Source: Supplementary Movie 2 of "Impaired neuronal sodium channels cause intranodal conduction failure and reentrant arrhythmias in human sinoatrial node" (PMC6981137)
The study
The authors optically map explanted, coronary-perfused human hearts, block neuronal and cardiac sodium channels with drugs, and test pacemaking and conduction in the sinoatrial node (SAN), the heart's natural pacemaker.

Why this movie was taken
It goes with Fig. 4b, post-pacing beats 7 to 9, recorded after 3.3 Hz atrial pacing during 1 µM tetrodotoxin (TTX, a sodium channel blocker); the heart appears to be non-failing donor 118258. Near-infrared voltage dye di-4-ANBDQBS. Top: field of view, 100 x 100 pixels (pixel size down to about 330 µm); relative fluorescence, blue = polarized, red = depolarized, nominal scale -75 to -35 mV (the "mV" under the map's position axis seems a mislabel). Oval: SAN border. RA, right atrium; RAA, right atrial appendage; IVC, inferior vena cava. The arrows mark the inferior medial (left) and inferior lateral (right) sinoatrial conduction pathways. Bottom: optical traces from the matching coloured asterisks (yellow lies in the RA); the black line is current time, about 6.5 to 7.4 s.

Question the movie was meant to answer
Where does depolarization travel within the SAN and between SAN and atrium during these beats?

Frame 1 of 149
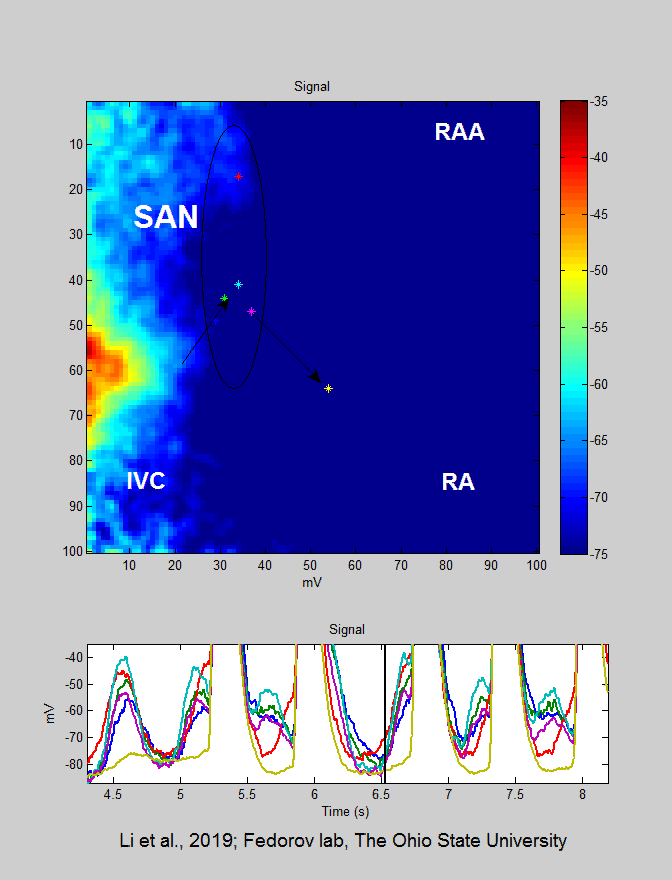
The human sinoatrial node is a compact pacemaker within the right atrial wall. Its cells normally depolarize spontaneously in diastole through funny current and calcium cycling, then fire slow, largely L-type-calcium upstrokes. Fibrosis and weak coupling insulate the node, so impulses reach the fast, sodium-driven atrium mainly through discrete conduction pathways (PMC4325882). TTX at 1 µM blocks neuronal sodium channels strongly but cardiac Nav1.5 only partly, so this experiment, after pacing stress, probes how much the node and its pathways rely on those channels.

The traces already suggest impaired exit: near 4.6 s the nodal sites rise to about -57 to -40 mV while the atrial site shows only a small bump, whereas later nodal humps precede full atrial upstrokes.

Now, at about 6.5 s, the system is in late diastole. The lateral atrium is at rest near -82 mV, and most nodal sites sit at their lowest potential, just beginning to rise, with the superior site slightly ahead. Medial tissue is more depolarized, peaking near -41 mV toward the IVC, beyond the start of the inferior medial pathway. This could be a new wave approaching the node or incomplete repolarization from the previous beat; one frame cannot distinguish them.

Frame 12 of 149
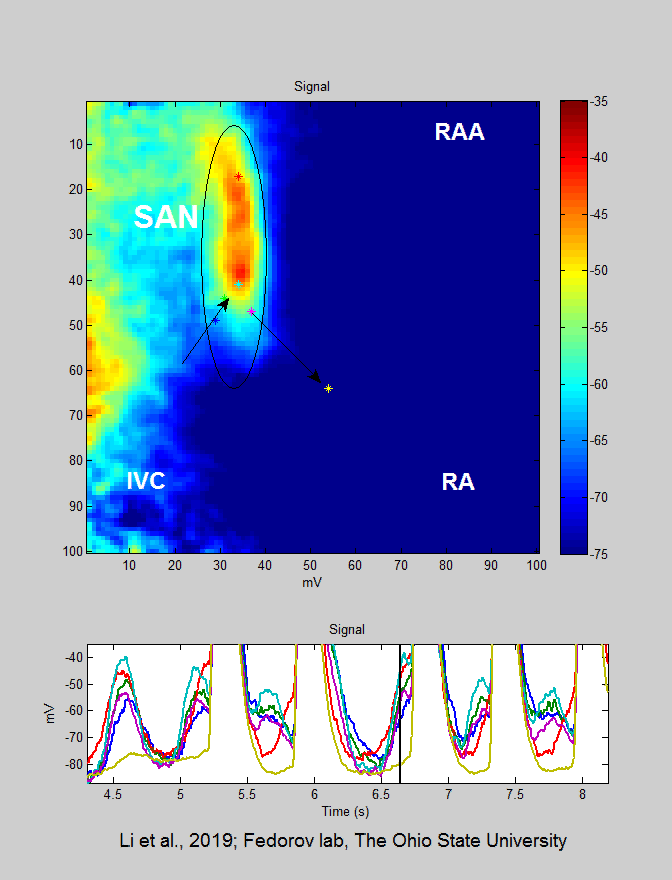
The node is now firing its own beat, and the atrium has not yet followed. Over about 110 ms, cells along the superior and middle node depolarize from roughly -70 or below to about -47 to -40 mV. The superior site leads at first, a mid-nodal focus appears soon after and overtakes it, and depolarization then creeps a few millimetres inferiorly. The sites at the nodal ends of the two inferior pathways lag at about -55 to -65 mV, and the inferior tip has barely moved from near -75. Such a gradual rise fits pacemaker depolarization merging into an L-type calcium upstroke, although optical averaging through the wall also slows it. The two foci could be separate pacemaker clusters or one wave surfacing twice.

The lateral atrium stays near -80 mV beside a sharp nodal border, as expected if fibrosis and weak coupling confine the current; the inferior lateral pathway has not yet activated it.

The medial depolarization near the IVC weakened without sending a front into the node, making residual repolarization likelier than an approaching wave. Superior medial tissue meanwhile rose diffusely to about -55 mV, so some medial interaction remains possible.

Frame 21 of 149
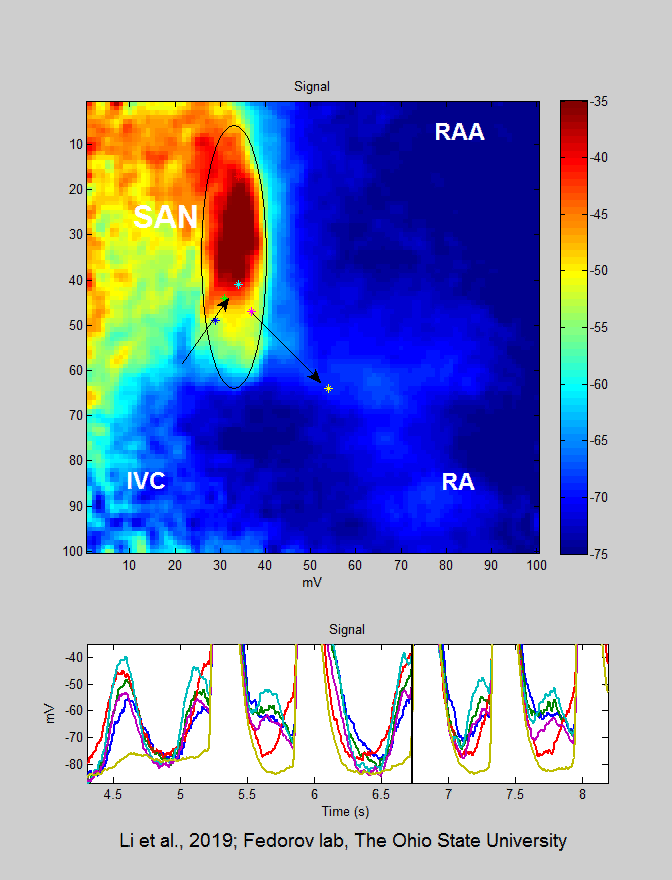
The node is now strongly depolarized, and the atrium is just beginning to respond. Over about 90 ms, cells between the superior and mid-nodal sites climb beyond -35 mV, while the inferior node lags at about -50 to -60 mV. Progress is uneven: the mid-nodal site peaks and briefly sags as the strongest depolarization shifts superiorly, then recovers. The site at the start of the inferior lateral pathway sags with it, and the rest of the inferior node creeps up only a few millivolts in 50 ms, probably because excitation there is weak or heavily loaded; no brisk wave runs down the node.

In the last 20 ms, lateral atrial cells rise to about -70 mV over a wide area, most clearly around and beyond the end of the inferior lateral pathway, and the atrial trace turns sharply upward. This speed suits recruitment of Nav1.5, which 1 µM TTX only partly blocks. Exit through that pathway is plausible, but no front is visible along it. Superior medial tissue jumps to about -45 mV simultaneously, so another exit, hidden deeper conduction or an atrial beat arising elsewhere remains possible.

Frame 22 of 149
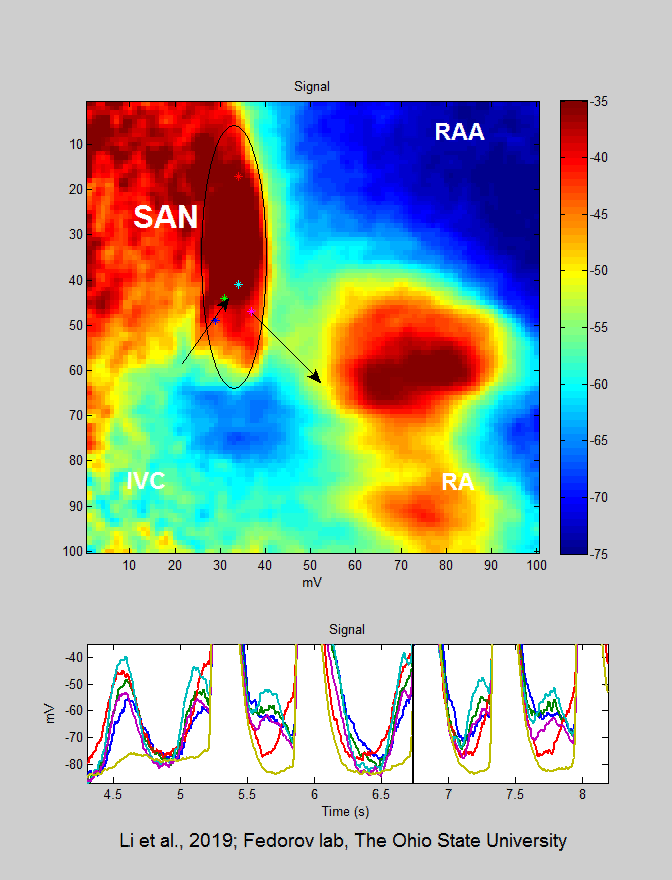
The atrium has now fired. In roughly 10 ms, lateral right atrial cells go from about -70 mV to above -35 mV at the core of a breakthrough, a rise far faster than the node's 200 ms climb and best explained by regenerative Nav1.5 current that survives partial TTX block. The earliest full activation lies several millimetres beyond the end of the inferior lateral pathway, with a weaker second focus further inferior, while the appendage is still at rest. Tissue between node and breakthrough reaches only about -55 mV, so no continuous surface front links them; the impulse probably travelled through an intramural pathway and surfaced in the atrium.

Superior medial tissue also jumps to about -40 mV, so exit may not be confined to the lateral side. The inferior node, stalled until now, rises abruptly to about -40 mV alongside the atrium. That timing suggests atrial or medial activation feeding back into it, though delayed intranodal conduction or optical signal from overlying atrium could look the same.

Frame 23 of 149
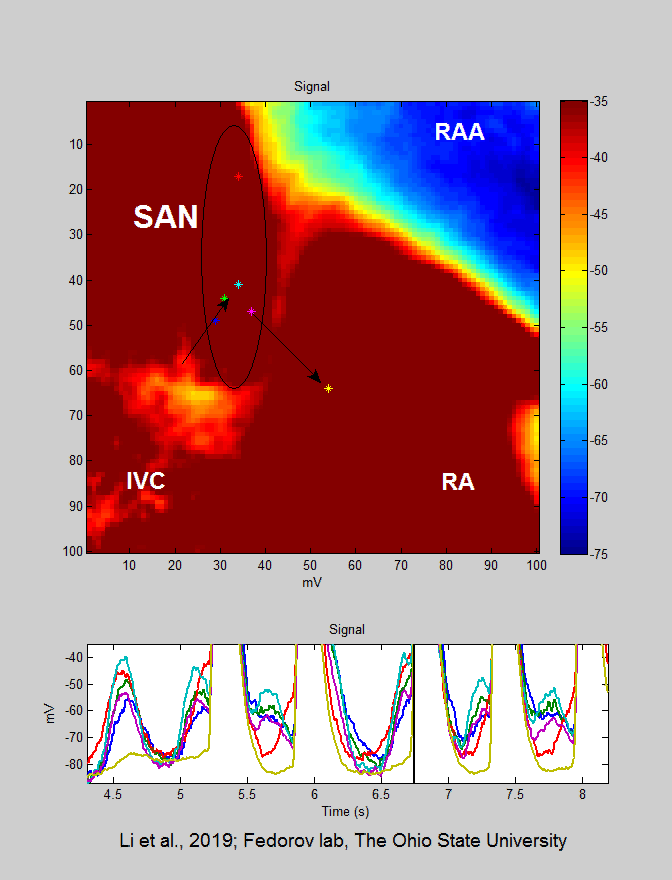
The atrium is now activating almost as a whole: in about 10 ms the lateral breakthrough merges with its inferior focus, fills the gap back to the node and pushes a steep front toward the still-resting appendage. The front's leading edge advances some 2-6 mm depending on position, roughly 0.2-0.6 m/s, so enough Nav1.5 remains available under 1 µM TTX for rapid atrial conduction.

A thin strip along the node's lateral border reaches only about -40 mV while tissue on both sides exceeds -35 mV. This supports insulation there, with the strip probably excited from the atrium rather than by direct nodal spread.

Medial tissue also fires, leaving the area around the inferior nodal tip and IVC among the last to rise, near -45 to -50 mV. Lateral and medial waves seem to converge there, favouring a separate medial exit or hidden conduction over spread around the inferior tip. The whole node now exceeds the -35 mV ceiling, probably with overlying atrial signal added, so inferior medial re-entry into it cannot be confirmed.

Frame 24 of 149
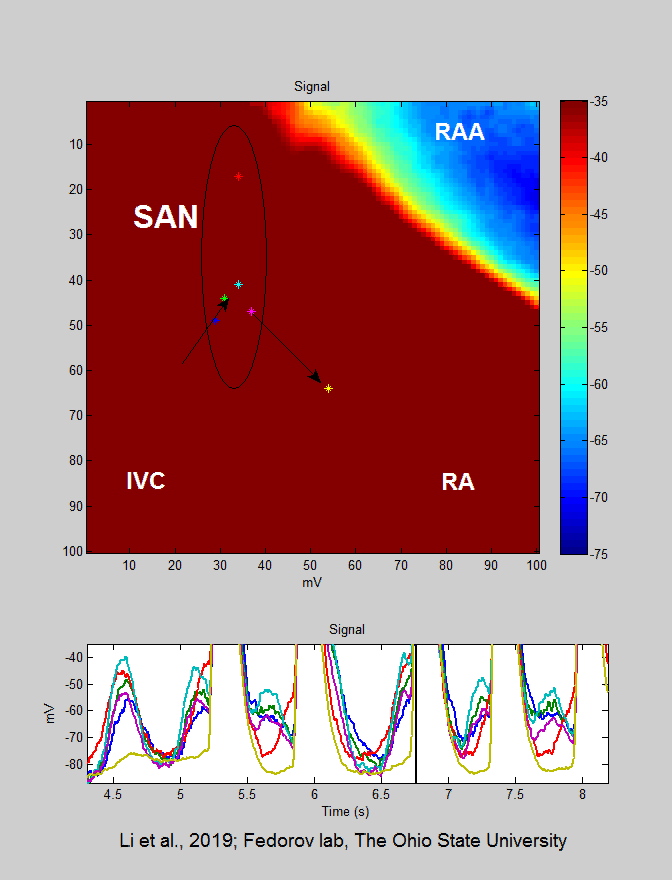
The right atrium is finishing its activation, leaving mainly the appendage to recruit. Over about 10 ms, the late territory around the IVC and inferior nodal tip rises past -35 mV without a distinct front crossing it, consistent with converging medial and lateral waves. The strip along the node's lateral border also fills, so insulation delayed its activation without preventing it.

The wave toward the appendage advances unevenly: about 4 mm beside the superior node, or 0.4 m/s, where the notch between nodal and lateral depolarization closes, but only about 1-2 mm farther laterally, or roughly 0.1-0.2 m/s there. Slowing could reflect partial Nav1.5 block, conduction across muscle bundles, or changing wall thickness; these frames cannot separate them. Ahead of the front, appendage tissue drifts up by a few millivolts, probably from electrotonic current or optical blur.

The node remains above the display ceiling, hiding any return through the inferior medial pathway.

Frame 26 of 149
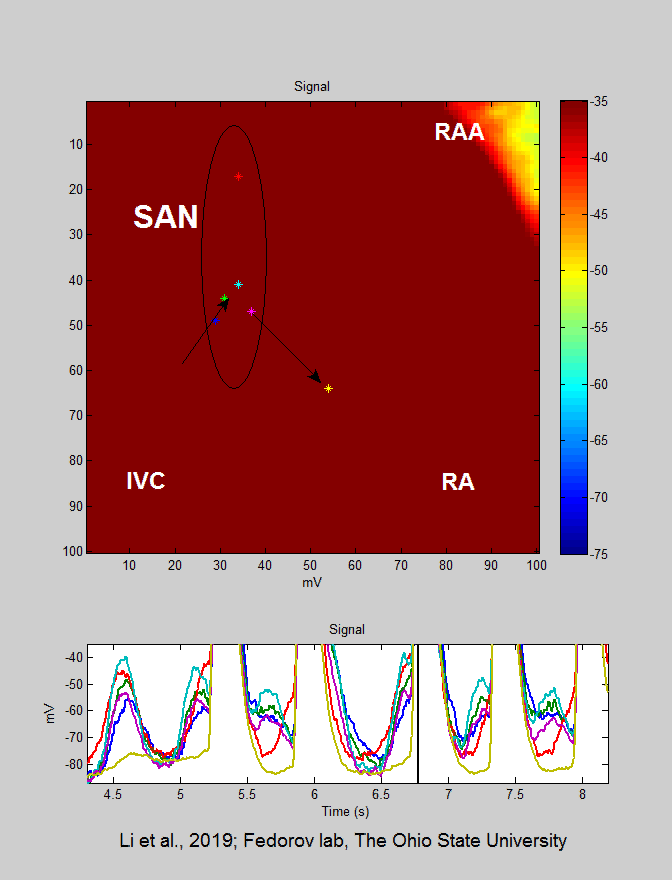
The atrial wave is now recruiting the right atrial appendage, the last tissue in view to depolarize, so this beat has activated nearly the whole mapped atrium. In about 20 ms the front sweeps from beside the superior node across to the lateral appendage, leaving only its far corner at about -50 mV. It first advances faster on the superior side (roughly 0.4 m/s) than laterally (about 0.1 m/s), turning the front, and then speeds up along its whole length to about 0.4-0.7 m/s. The slow lateral stretch was therefore local and brief, which suggests bundle geometry or wall structure more than a uniform effect of TTX.

Appendage tissue millimetres ahead of the front also rises by about 10-15 mV in the last 10 ms. That is too broad for electrotonic current alone, which I favoured earlier together with blur. Activation in deeper trabeculated muscle, mixed into the surface signal, is more likely, and it would make these speeds approximate.

The node and its pathways stay above the display ceiling, so any re-entry into them remains hidden.

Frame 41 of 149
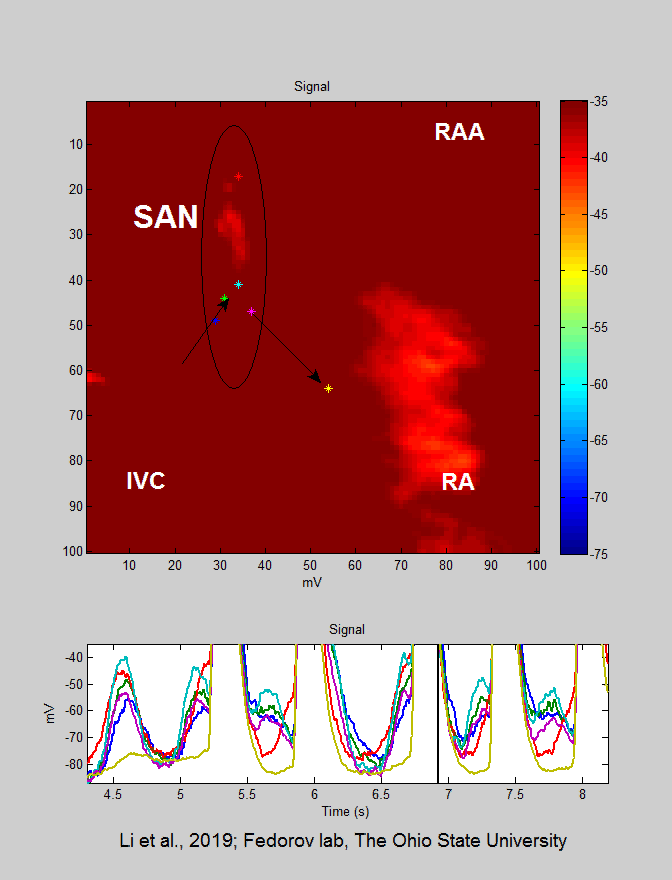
The right atrium and node have now begun to repolarize, after the appendage finished depolarizing. The last appendage corner passes -35 mV within about 10 ms. The whole field then stays above that ceiling for roughly 130 ms, which hides the plateau and any activity within the node.

In the last 20 ms, a band of lateral atrium over a centimetre long falls to about -40 to -43 mV. It overlaps the region that fired first, about 190 ms ago, while the late-firing appendage remains depolarized. Recovery order here therefore roughly follows activation order. Inactivating calcium current and outward potassium currents probably drive it.

A small patch between the superior and middle nodal sites also dips to about -38 mV, although the node depolarized before the atrium. This may mean longer nodal action potentials, or overlying atrium holding the optical signal up. No new front appears, so re-entry into the node remains neither shown nor excluded.

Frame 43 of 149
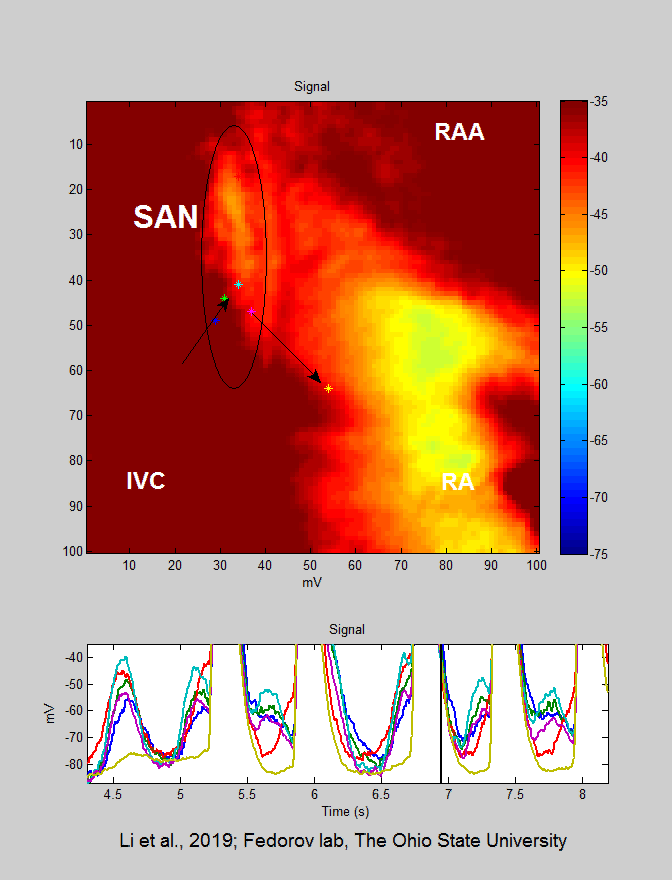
The right atrium is now well into repolarization, and recovery is spreading unevenly across the field. In about 20 ms, the lateral atrial core falls roughly 10 mV to about -51 mV, probably as potassium currents dominate and calcium current fades. The recovered region widens toward the node by several millimetres, reaching the atrial recording site and the start of the inferior lateral pathway, both near -40 mV. This is not necessarily a conducted wave, since cells may simply be recovering in sequence.

The superior and middle node recovers as its own island, to about -45 mV, before joining the atrial region. Because it is not just an extension of atrial recovery, it probably includes a nodal component.

The inferior medial node and tip, the IVC side and medial tissue remain above -35 mV. Medial atrium fired early, and parts of the later-firing appendage are already slipping to about -37 mV, so my activation-order rule is incomplete: action potential duration must also differ regionally. The persistent inferior medial depolarization could reflect late excitation through the medial pathway, longer action potentials or overlapping atrial signal; no front distinguishes these.

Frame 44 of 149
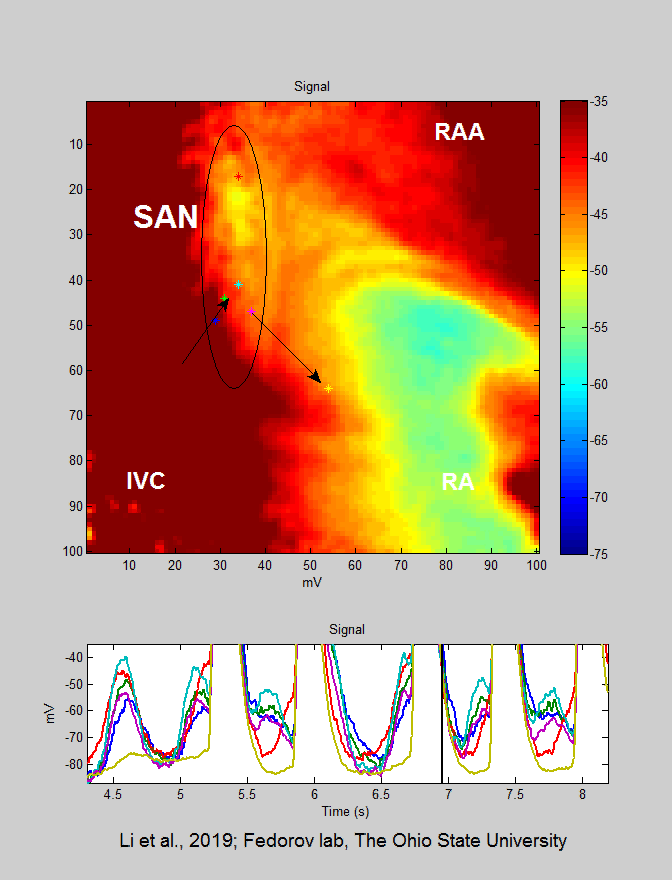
The right atrium and upper node are repolarizing in parallel. In about 10 ms, the lateral atrial core falls from roughly -51 to -57 mV and the superior node from about -45 to -49 mV. Such similar drops across well-separated tissue support local recovery, probably driven by potassium currents, more than a conducted wave. The appendage half nearest the node also slips to about -40 mV, while its far, last-activated part stays above -35 mV, so activation order still shapes recovery there.

Within the node, recovery extends along the lateral side past the mid-nodal and lateral pathway sites, but cells at the inferior medial pathway and inferior tip remain above -35 mV alongside medial tissue. A difference of at least 10 mV now spans a few millimetres of node. That unevenness could favour re-entry, since late cells can pass current to recovering neighbours, but none re-depolarizes here. Late excitation, longer action potentials and overlapping medial atrial signal remain possible causes.

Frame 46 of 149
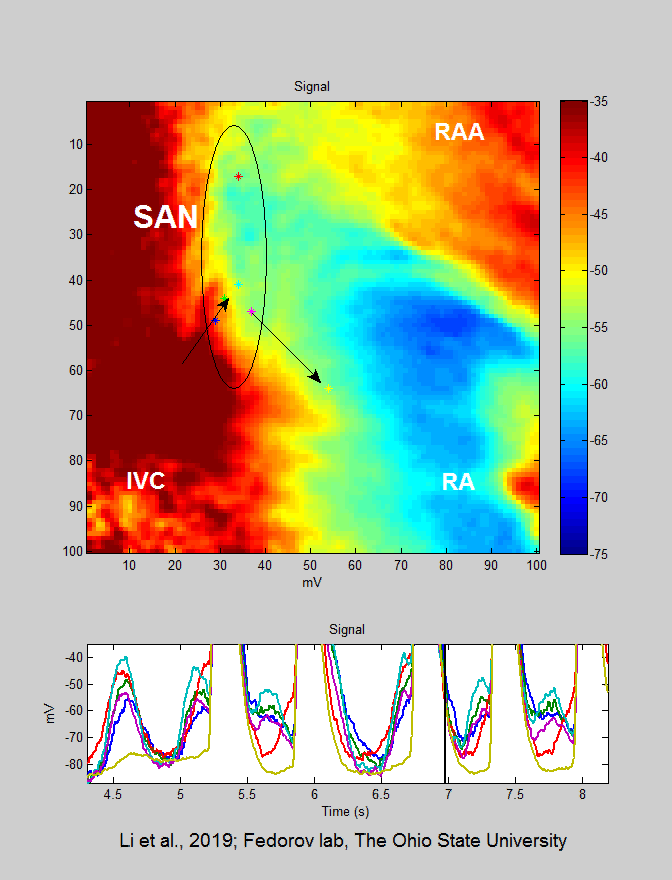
The node and atrium keep repolarizing, and recovery is now reaching the inferior node. In about 20 ms the lateral atrial core falls from roughly -57 to -67 mV, the superior node from about -49 to -57 mV, and the whole mapped appendage drops below -35 mV. These similar rates again favour local recovery, driven by outward potassium current.

Cells at the inferior medial pathway sites, held above the ceiling longer than the mid-node, now fall to about -40 to -48 mV. With no rebound visible, delayed repolarization fits better than a fresh re-entrant excitation, though activity above -35 mV would have been hidden.

The medial edge of the inferior tip and the neighbouring medial tissue remain above -35 mV, so over 20 mV separates them from the mid-node across a few millimetres. This medial tissue fired with the atrium yet recovers last, probably through longer action potentials. That supports my earlier reading of the medial depolarization near the IVC at the movie's start as residual repolarization.

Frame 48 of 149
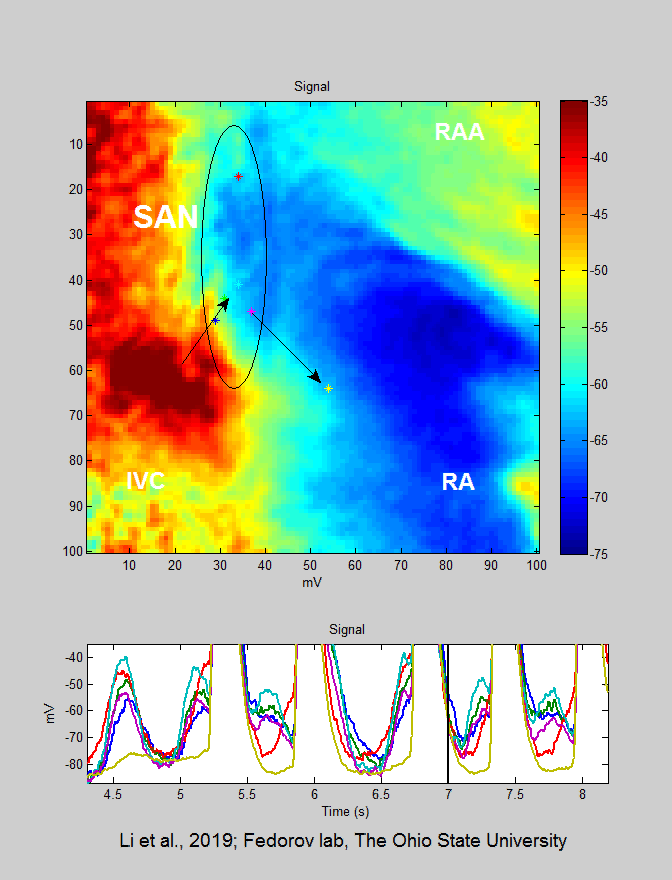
The node and lateral atrium are nearing rest, while the last strong depolarization shrinks to a patch at the start of the inferior medial pathway. In about 20 ms the superior and mid-node fall to about -60 to -65 mV. The lateral atrial core slows as it reaches about -72 mV, as expected when inward-rectifier potassium current brings it toward rest.

Superior medial tissue and the IVC side finally drop below -35 mV, leaving a patch about 8 mm wide above that level beside the inferior nodal tip. It contracts from its superior and IVC edges and sends no front into the node, so locally prolonged repolarization still fits best, though a weak or deep excitation sustaining it cannot be excluded.

The pathway now joins late, depolarized tissue to recovering nodal cells, over 25 mV apart across a few millimetres. That could supply current for nodal re-entry, but the inferior nodal sites are still repolarizing, so none has begun at the surface.

